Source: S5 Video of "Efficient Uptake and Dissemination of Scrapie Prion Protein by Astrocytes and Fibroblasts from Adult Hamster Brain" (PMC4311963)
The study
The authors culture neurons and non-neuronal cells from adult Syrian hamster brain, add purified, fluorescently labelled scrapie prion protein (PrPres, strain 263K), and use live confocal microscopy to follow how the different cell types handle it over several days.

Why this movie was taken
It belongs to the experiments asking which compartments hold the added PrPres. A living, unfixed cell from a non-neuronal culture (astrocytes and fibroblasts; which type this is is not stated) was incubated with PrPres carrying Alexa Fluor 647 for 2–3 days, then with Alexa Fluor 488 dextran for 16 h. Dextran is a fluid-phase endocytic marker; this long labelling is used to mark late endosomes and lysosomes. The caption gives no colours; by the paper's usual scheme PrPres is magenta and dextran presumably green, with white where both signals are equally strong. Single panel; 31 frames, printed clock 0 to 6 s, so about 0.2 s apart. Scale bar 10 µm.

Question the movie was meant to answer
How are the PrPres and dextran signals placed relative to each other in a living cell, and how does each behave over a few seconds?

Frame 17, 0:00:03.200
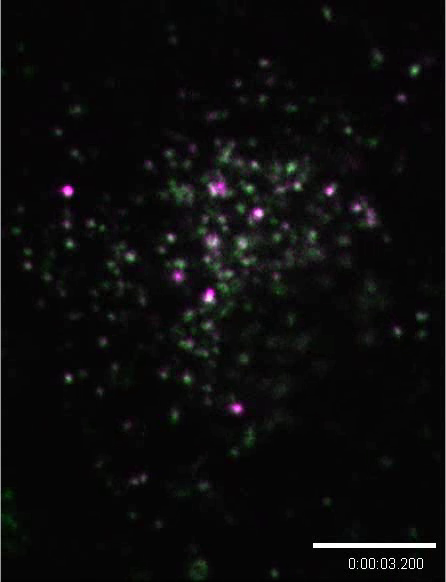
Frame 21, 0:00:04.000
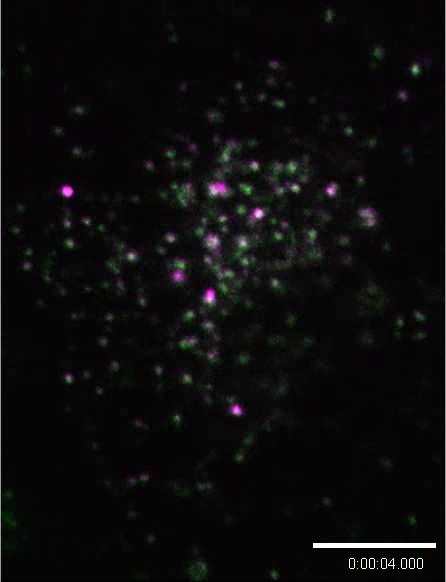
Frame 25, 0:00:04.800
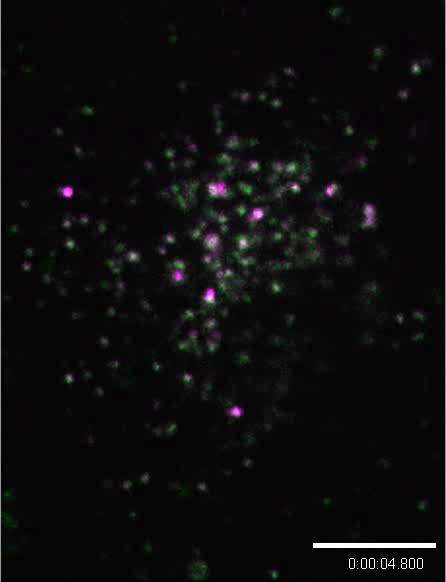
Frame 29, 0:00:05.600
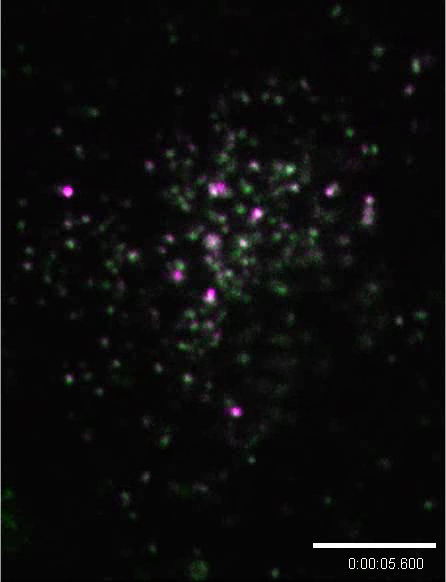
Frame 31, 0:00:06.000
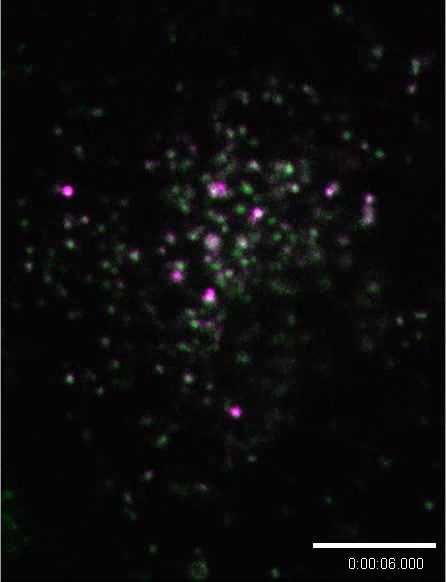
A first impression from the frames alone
A parked PrPres deposit meets a mixed organelle, and the pair re-emerges as an elongated body with a PrPres-rich tip. Seen: the deposit stays put for about 3 s, then closes on a mixed structure that extends a lobe toward it. They form one lobed patch by frame 21, which stretches into a body about 2.5 µm long. From frame 29 a compact PrPres-rich punctum stands at its upper end. Known: endolysosomes exchange content by brief contact or full fusion. Inference: this may be a reversible contact in which the dense aggregate does not mix with the host lumen, or an aggregate-bearing domain being pulled out. Either would bear on how PrPres spreads between compartments. Overlap in projection remains possible.

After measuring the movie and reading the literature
Prion clump passes or docks beside an organelle
In one encounter in one living brain-derived cell, a bright speck of taken-up prion protein that had sat still for three seconds was met by a larger organelle, dimmed as it moved along it, and stood out again at its end almost as bright as before; whether the two only passed, briefly docked or exchanged a little content cannot be told.

The test that would decide this, whether the two organelles lie at the same depth, cannot be run: the movie is one optical plane without a membrane marker. It is also one event in one cell, 1 of 15 bright compact peaks followed. Within those limits it looks more like a pass-by or brief docking than a merger.

The deposit sits still for three seconds while the mixed organelle turns and creeps towards it. From frame 17 it moves along one nearly continuous path over the organelle to its far end, where it stands apart from frame 29. Frames 20-23 are poorly resolved, so that it is the same deposit is inferred from the path, the unchanged width and the return of 87-90% of its PrPres amplitude.

Two described details change. The organelle was elongated from the start; its fitted length changes by 0-3 px depending on the assumed spot width, so most of the 2.5 µm body is that organelle with the deposit at its end. And the lobe is probably a small dual-labelled vesicle that leaves the contact site at frames 17-18 at about 2.3 µm/s, above the 0.14-1.2 µm/s peak range in the paper. Its origin is unresolved.

The dimming is real. The local PrPres signal falls to 82% and recovers to 99%; none of 67 control boxes does this. In-focus overlap would keep the sum constant and saturate the display; a deposit dimmed to 40% reproduces the loss. I therefore favour a move out of the focal plane, about 60%.

Three measurements speak against a clean pass-by. The dextran signal dims less than the PrPres signal, both when fading and when recovering; a time lag between channels cannot do that, though a focus offset between colours or local background might. The organelle is brighter afterwards in both colours. And the tip has a lower PrPres-to-dextran ratio than the deposit had. Some exchange of content is possible, and docking too, since the pair end up adjacent. The movies may be filtered, so I do not read transfer from these intensities.

The other movies cannot test the event. The paper reports only co-localization and rapid movement; its matching figure panels show fixed cells. Splitting and fusion of such vesicles, kiss-and-run and tethering are established. What remains is one ambiguous encounter of a PrPres deposit. Fast z-stacks with a membrane marker would settle it.

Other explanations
1. Brief docking or kiss-and-run without mixing of the dense aggregate: 20%. For: the host creeps to the deposit just before it moves; they end adjacent; red mostly returns. Against: no membrane marker; does not explain the loss of total red.
2. Partial exchange, PrPres lost to the host or to the vesicle leaving at f17-18: 12%. For: red falls more than green; tip red/green is lower than before (1.8 to 1.4); host brighter afterwards in both colours; timing of the vesicle. Against: the vesicle carries about 1,500-2,000 red units while the deposit aperture lost about 3,600 by f19 and regained most of it; host overlap contaminates late ratios.
3. Full fusion, then an aggregate-bearing domain pulled out: 5%. For: merged outline in f20-27. Against: host length nearly unchanged; total red not conserved.
4. Tip is a different particle: under 3%. No arriving vesicle found; the extra one moves away. Frames 20-23 leave an identity gap.
5. Codec, drift or bleaching: under 2%; 14 control peaks and 67 control boxes.

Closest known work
Nearest opened: PMC3200357 (passages), live two-colour tracking in which endolysosomal vesicles repeatedly split and fuse, and LAMP1/Rab7 vesicles are terminal for dextran. Same: encounters and vesicles leaving larger ones. Differs: BS-C-1 cells, membrane markers at 0.5 Hz, no prion aggregate.
PMC8186482 (opened in passages): kiss-and-run, full fusion, tethered late endocytic organelles with small pores. Same: contact without full merging is established. Differs: electron microscopy of manipulated HeLa cells.
PMC4311963 (source, opened): same movie; co-trafficking and speeds only.
PMC5026700 (abstract in search only): kissing and full fusion form endolysosomes.
What is left as new: one unresolved close encounter involving a dense PrPres deposit. Searches returned no paper, judged from titles and openings, on an aggregate-bearing lysosome passing another organelle unmixed.

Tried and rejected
- Substantial stretching of the host: not supported; 0-3 px change depending on assumed spot width.
- In-focus overlap at one depth: rejected by pasting the real deposit onto the real host.
- Third vesicle as source of the tip: only one found, moving away.
- Bleaching, drift, general focus change: rejected by 14 control peaks and 67 boxes.
- Channel lag as the reason red dims more than green: I proposed it, but green stays higher during recovery too, so it fails.
- 'Host brightness unchanged': withdrawn; it rises in both colours.
- Other encounters in this movie: no other of the bright compact peaks clearly met and separated from a neighbour; one apparent 4 px approach is the host track jumping.
- Counting dips in S3 and S6: only suggestive; the first attempt on S6 crashed and was rerun.

